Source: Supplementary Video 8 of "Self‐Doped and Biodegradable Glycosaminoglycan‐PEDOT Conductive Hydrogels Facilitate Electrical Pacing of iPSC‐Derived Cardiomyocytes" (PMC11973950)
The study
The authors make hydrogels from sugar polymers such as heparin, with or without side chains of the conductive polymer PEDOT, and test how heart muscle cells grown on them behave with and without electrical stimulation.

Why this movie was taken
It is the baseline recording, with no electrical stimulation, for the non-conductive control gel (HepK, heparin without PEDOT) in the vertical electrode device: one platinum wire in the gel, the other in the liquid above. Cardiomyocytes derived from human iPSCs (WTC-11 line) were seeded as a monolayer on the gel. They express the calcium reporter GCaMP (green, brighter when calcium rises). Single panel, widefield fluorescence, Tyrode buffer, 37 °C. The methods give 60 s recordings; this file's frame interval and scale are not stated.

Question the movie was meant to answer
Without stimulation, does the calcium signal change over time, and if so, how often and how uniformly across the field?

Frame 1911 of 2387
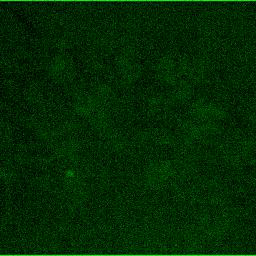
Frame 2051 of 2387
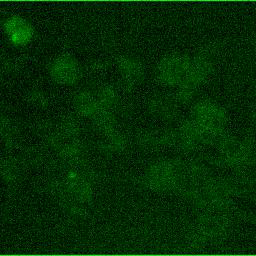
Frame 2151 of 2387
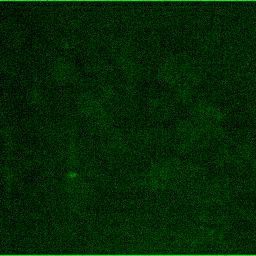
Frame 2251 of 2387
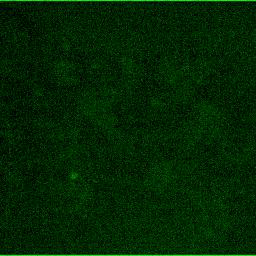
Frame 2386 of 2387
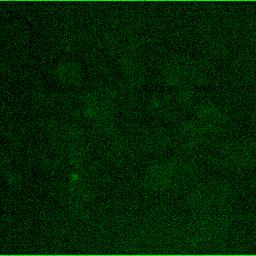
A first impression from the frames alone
The network beat seems to tug the edge cluster, so its second firing could be mechanically triggered. Seen, by eye from few frames: the edge cluster lies further toward the network during the shared beat (2181) than when it fires alone before a network beat (2317), by roughly 2-3% of field width. It also appears to slide slightly back from 2045 to 2051 as network calcium falls. This would be a reversible pull, separate from the lasting drift. Established: stretch-activated channels can depolarize cardiomyocytes, and contraction lags calcium. Inference: the roughly 0.1 s delay of the second firing, against about 25 ms spread inside the network, could reflect mechanical pulling through tissue or soft gel rather than, or as well as, slow gap-junction conduction. That would give coupling even where no cell bridge is visible. The timing alone cannot separate the two.

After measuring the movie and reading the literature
Network tugs a rogue cluster; electrical relay likelier
A small clump of heart muscle cells with its own rhythm is visibly tugged when its neighbours beat, and in 6 of 16 beats it fires just after them, but whether the tug or ordinary electrical spread triggers it is untested, and electrical spread fits better.

First, what is missing: no recording here blocks contraction, gap junctions or stretch channels, and sampling is about 100 ms. The tug is measured; the cause of the extra firing is untested.

A cluster at the upper left beats to its own clock. Firing alone it sits at x = 16-18 px; during network beats at frames 2028-2181 it moves to 24-26 px and returns. An image fit with free brightness gives the same 8 px, and shows a shift toward the network in 9 of 11 beats that could be fitted. At 2333 it moves while its own calcium is falling. Its neighbour moves with it, separation unchanged, and its outline is not visibly stretched. The right side of the field moves differently, so this is tissue, not stage.

In 3 of 16 network beats (215, 848, 2028) the cluster fires a second time 88-93 ms later. These cannot be its own clock, which runs at 136-152 frames. In three more it follows by 18-28 ms after a long rest. With under 29 frames of recovery it responded in 0 of 10.

Does the pull cause it? The timing test is mixed. Motion was ahead of the second calcium rise in 2 of 3 second firings and behind in 1. Against the pull: its size grew from about 3 to 8 px while the delay did not change, although early shifts are near the measurement limit and the cluster was then cut by the frame edge. The rested lag looks too short for a mechanical step, with edge calcium rising about when the pull begins. But those three follow-ons came when the cluster was due anyway; its own clock alone would place all three there with p=0.0085, a test chosen after looking.

The best reading, about 75%, is a weakly coupled second pacemaker captured electrically once recovered, with longer delay when only partly recovered. Cells that beat with the network lie about 5-7 px away, so "no bridge" is not established. A pure mechanical trigger is about 10%, and help from the pull about 12%.

Modulated parasystole in human stem-cell spheroids is the nearest known result. Mechanical synchronising across gel or plates is known too, over minutes for gel pacing. The source paper mentions unsynchronised clusters on this gel, but the passages and Figure 4 do not show the tug or capture. None of five other movies had a clear second cluster, so this is one cluster in one movie.

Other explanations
(1) Mechanical pull alone triggers the second firing (about 10%). For: network-locked pull; motion ahead of second calcium in 2 of 3; gel substrate; published precedent. Against: motion behind in 1 of 3; delay unchanged as the pull more than doubles; rested lag about 23 ms; no cluster deformation. Strain out of plane, below the cluster, or beyond the frame was not measurable.
(2) Electrical capture with the pull helping near threshold (about 12%). Not separable with these data.
(3) Coincidence of two free oscillators (about 3% for all six). Against: 36-42 frame edge intervals occur only with the 3 second firings; p=0.0004 overall. For the 3 rested follow-ons alone it stays a live option (p=0.0085).
(4) Apparent motion from scattered light or the cluster's own contraction. Not the main cause: network glow over the cluster is about 8 grey levels against about 84 for its own signal, and it moves at 2333 while its own calcium falls. However, the fit also shifts by 1-3 px at the dim start and tail of solo firings, so the early 3 px tugs are close to this limit; the 8 px ones are not.
(5) Whole-stage motion. Rejected: the upper-right cluster moves about 2 px in y and almost none in x, while the left side moves up to 8 px in x.

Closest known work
Nearest: PMC12900431 (opened by passages): phase response of hiPSC-CM spheroids and a modulated parasystole model with one-way resetting, refractory period and conduction delay. Same: a spontaneous human cluster reset by an outside beat only after recovery. Differs: optogenetic stimulus, no motion. Left as new: only that one such cluster is captured by a spontaneous network on a HepK gel while being visibly tugged.
PMC5797104 (opened by passages): theory; cites Nitsan et al. for cells about 100 micrometres apart synchronising through gel. Differs: about 15 min to entrain, not one pull per beat.
PMC8313529 (opened by passages): hiPSC-CM spheroids synchronise through a movable plate without contact. Differs: imposed compression.
PMC9541716 (opened by passages): stretch and release raise beat rate in mouse cultures; blebbistatin attenuates the stretch response, streptomycin does not.
PMC6864514 (opened by passages): small spheroid sources often fail to drive adjoining myocardium (8-17% of beats in one design).

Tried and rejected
Bright-speck tracking as an independent motion marker: shows beat-locked jerks and step-like lasting drift from about frame 1741, but light from the cell beneath it contaminates the peaks. Correlation tracking of the neighbour for motion onset: unreliable before -3 frames because resting cells are dim and drift biases the reference; its raw values do suggest motion as early as network calcium, which would favour the pull idea, but were not trusted. Block-wise search in other movies: stray counts also arise in dim or moving blocks, including in the main movie. Movie 6 shows double calcium peaks, but together in all five regions sampled. My first statement that motion leads or matches calcium in the second firing came from 2028 alone; over all 3 it is 2 ahead, 1 behind.

